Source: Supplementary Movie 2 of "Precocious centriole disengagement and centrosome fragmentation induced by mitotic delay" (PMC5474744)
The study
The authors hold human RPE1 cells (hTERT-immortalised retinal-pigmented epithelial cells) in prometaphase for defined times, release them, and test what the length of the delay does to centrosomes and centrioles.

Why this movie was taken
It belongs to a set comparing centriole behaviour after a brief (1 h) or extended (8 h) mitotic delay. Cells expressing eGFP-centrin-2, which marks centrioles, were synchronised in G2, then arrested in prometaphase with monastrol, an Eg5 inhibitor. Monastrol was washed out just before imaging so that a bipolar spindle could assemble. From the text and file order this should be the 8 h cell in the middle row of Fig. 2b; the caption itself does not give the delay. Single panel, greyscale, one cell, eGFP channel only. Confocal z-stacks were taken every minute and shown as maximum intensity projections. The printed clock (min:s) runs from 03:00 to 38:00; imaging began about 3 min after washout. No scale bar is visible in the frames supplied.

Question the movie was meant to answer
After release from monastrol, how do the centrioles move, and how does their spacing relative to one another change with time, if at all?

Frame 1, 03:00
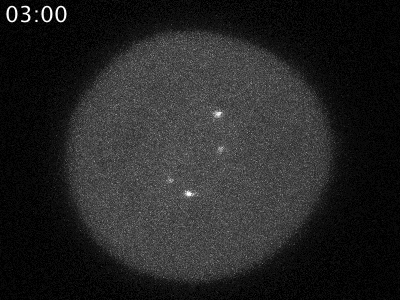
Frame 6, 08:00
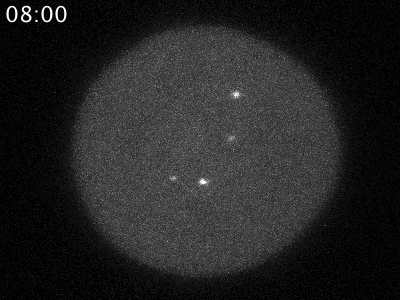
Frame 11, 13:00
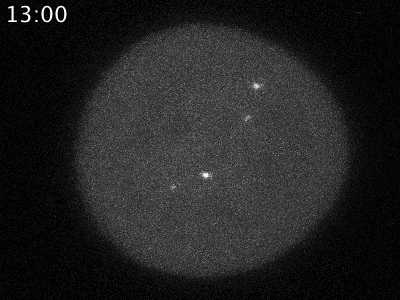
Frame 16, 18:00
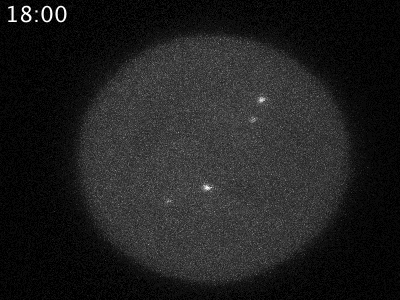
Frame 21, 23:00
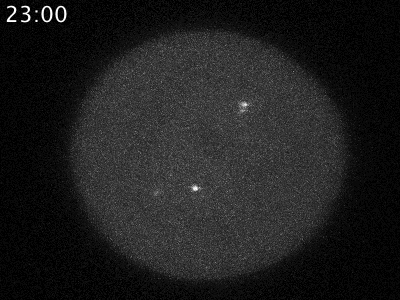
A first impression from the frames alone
The two dim centrioles drive early pole separation, which may explain the opposite behaviour of the two pairs. Seen: by my reading of the reduced frames (about 1% of cell diameter error per position), the dim-to-dim distance about doubles between 03:00 and 20:00, from roughly 22% to 45% of the cell diameter. The bright-to-bright distance rises only from about 32% to 38-39% by 14:00 and is back near 37% by 20:00. The notes tracked pair midpoints, which hides this. If the two dim centrioles are pushed apart while the bright ones are largely left behind, the pair with its dim centriole inside must close and the pair with its dim centriole outside must widen, as seen from about 11:00 to 20:00. One process would then cover both 'opposite fates'. Known: Eg5 slides antiparallel microtubules apart. Inference: after a long delay the dim partners, perhaps daughters, may carry much of the microtubule array engaged by Eg5, so the loosened daughter acts as the pole organiser. That the dim foci are daughters is not shown.

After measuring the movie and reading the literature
Dim centrioles spread more, but cause is untested
In this flattened movie of one cell, the distance between the two faint centrioles doubles while the bright ones separate only modestly, but most of the extra spreading comes after the first few minutes and could reflect ordinary repositioning or a turning spindle, so it does not show that the faint centrioles drive the poles apart.

What cannot be tested comes first: the z-stacks are absent, no microtubules or age markers were imaged, and the one testable other cell went against the idea (0 of 1). Everything below is one cell in projection.

The first reader's numbers hold. I tracked the four centrin spots until the upper pair merged. Between 03:00 and 20:00 the dim-dim distance grows from 59 to 124 pixels, 23 to 48% of cell diameter; bright-bright goes from 85 to 105 at 14:00 and 100 at 20:00. Tracking noise is about one pixel.

The causal claim fares worse. Over frames 1-6 the dim excess is 2.9 pixels, with an interval spanning zero; frames 1-7 slopes are 1.90 and 1.55 pixels per frame. The upper bright centriole moves outward most in frames 1-8. The strong divergence follows, with slopes of 7.6 and 2.4 in frames 8-12. There is no clear lead or lag. Later, bright-bright grows from 96 to 114 while the lower dim centriole returns to its partner.

Some measurements go against my reading. Over frames 1-18 the dim centrioles have the two largest outward displacements (34 and 29 pixels; brights 25 and -7). Proportional growth favours dim-dim even early (1.19 v 1.09 times), and by frame 8 the excess excludes zero. So I show that an early lead is undetected, not that it is absent.

Other movies: in the second 8 h cell the two dimmest spots converge (85 to 7), though pairings there are uncertain. In the 1 h cell the poles go from 55 to 128 pixels with tight pairs.

Depth matters. One rigid arrangement turning up to about 50 degrees reproduces the doubling with constant 3D distances. It leaves more error than noise, and 44% of non-rigid surrogates fit as well, so turning is neither shown nor excluded; it could also affect the pole distances above.

The likeliest account, about even odds, is early spreading followed by separate repositioning of loosened centrioles and pole focusing (inference). Opposite pair fates and dim-dim growth are partly the same geometry, and closure and widening are only weakly anticorrelated.

The paper shows this cell in Fig. 2b and reports re-association and HSET dependence, without comparing dim and bright; its model, Fig. 7, shows no daughter-led separation. Disengaged daughters that organise microtubules are known after Cep57 loss, microtubule pulling is proposed for Eg5-inhibited cells, and clustering of extra poles is known in RPE1. What is left as new is a one-cell description; its mechanism is untested, and dimness is not age.

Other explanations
1. Turning of a nearly fixed 3D arrangement seen in projection (about 30% as main cause, frames 1-18). For: one rigid shape (bright-bright 102, dim-dim 132 px, turning up to about 50 degrees) predicts dim-dim 57 -> 124 and bright-bright 86 -> 99 at 1.63 px rms, against 6.65 px for in-plane motion only. Against: implied error 2.4 px exceeds 0.7-1.0 px noise and rises to 3.2 px by frame 22; 44% of 214 non-rigid surrogates fit as well. Not excluded, not shown. It could equally affect the pole distances I use against the daughter-led idea, in Movies 1 and 2.
2. Dim (perhaps daughter) centrioles drive separation through Eg5 (about 12%). For: frames 7-18 divergence and net outward motion of both dim foci; disengaged daughters can organise microtubules after Cep57 loss. Against: no clear lead in the first 5-6 min, an upper bright focus moves out most in frames 1-8, no clear lag (correlations 0.45, 0.44, 0.37 at lags -1, 0, +1), late pole growth while the lower dim retracts, 0 of 1 repeat, and pole separation with tight pairs in Movie 1.
3. Tracking error, drift, bleaching or swap (under 5%): inter-spot distances cancel drift, and the effect is tens of times the noise.

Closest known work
Nearest: PMC5474744 (source, opened): same cell, separation and re-association, HSET dependence from fixed cells. Left as new: only the dim-dim versus bright-bright description in 1 cell.
PMC6389942 (opened by keyword): Cep57 loss in HeLa; live centrin shows disengaged centrioles moving about, some to the opposite pole; disengaged daughters gain PCM and ectopic microtubule-organising activity; most cells still become bipolar. Differs: no Eg5 washout, no daughter-led pole separation in the passages read.
PMC4583256 (opened by keyword): Eg5 inhibitor STLC separates centrioles, nocodazole reduces it, microtubule pulling proposed. Differs: no release tracking in the passages read.
PMC6687892 (opened by keyword): replication stress disengages RPE1 centrioles; transient multipolar spindles cluster. Differs: trigger, no dim/bright kinetics in the passages read.
PMC10541884: abstract only.

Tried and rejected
In-plane rigid motion alone: rejected, 6.65 px rms. Rigid 3D turning: fits fairly well but the test is too flexible to prove it; kept as a rival. A frames 1-8 rigid fit gave a degenerate huge structure; discarded. Lead/lag: broad peak at lags -1 to +1, no lead. One process for closing and widening: increments correlate only -0.37 (frames 1-18) and -0.18 (1-22). Endpoint choice: averaged endpoints and slopes leave the timing result unchanged. After frame 22 the upper pair was not resolved by the tracker, so dim-dim stops there.

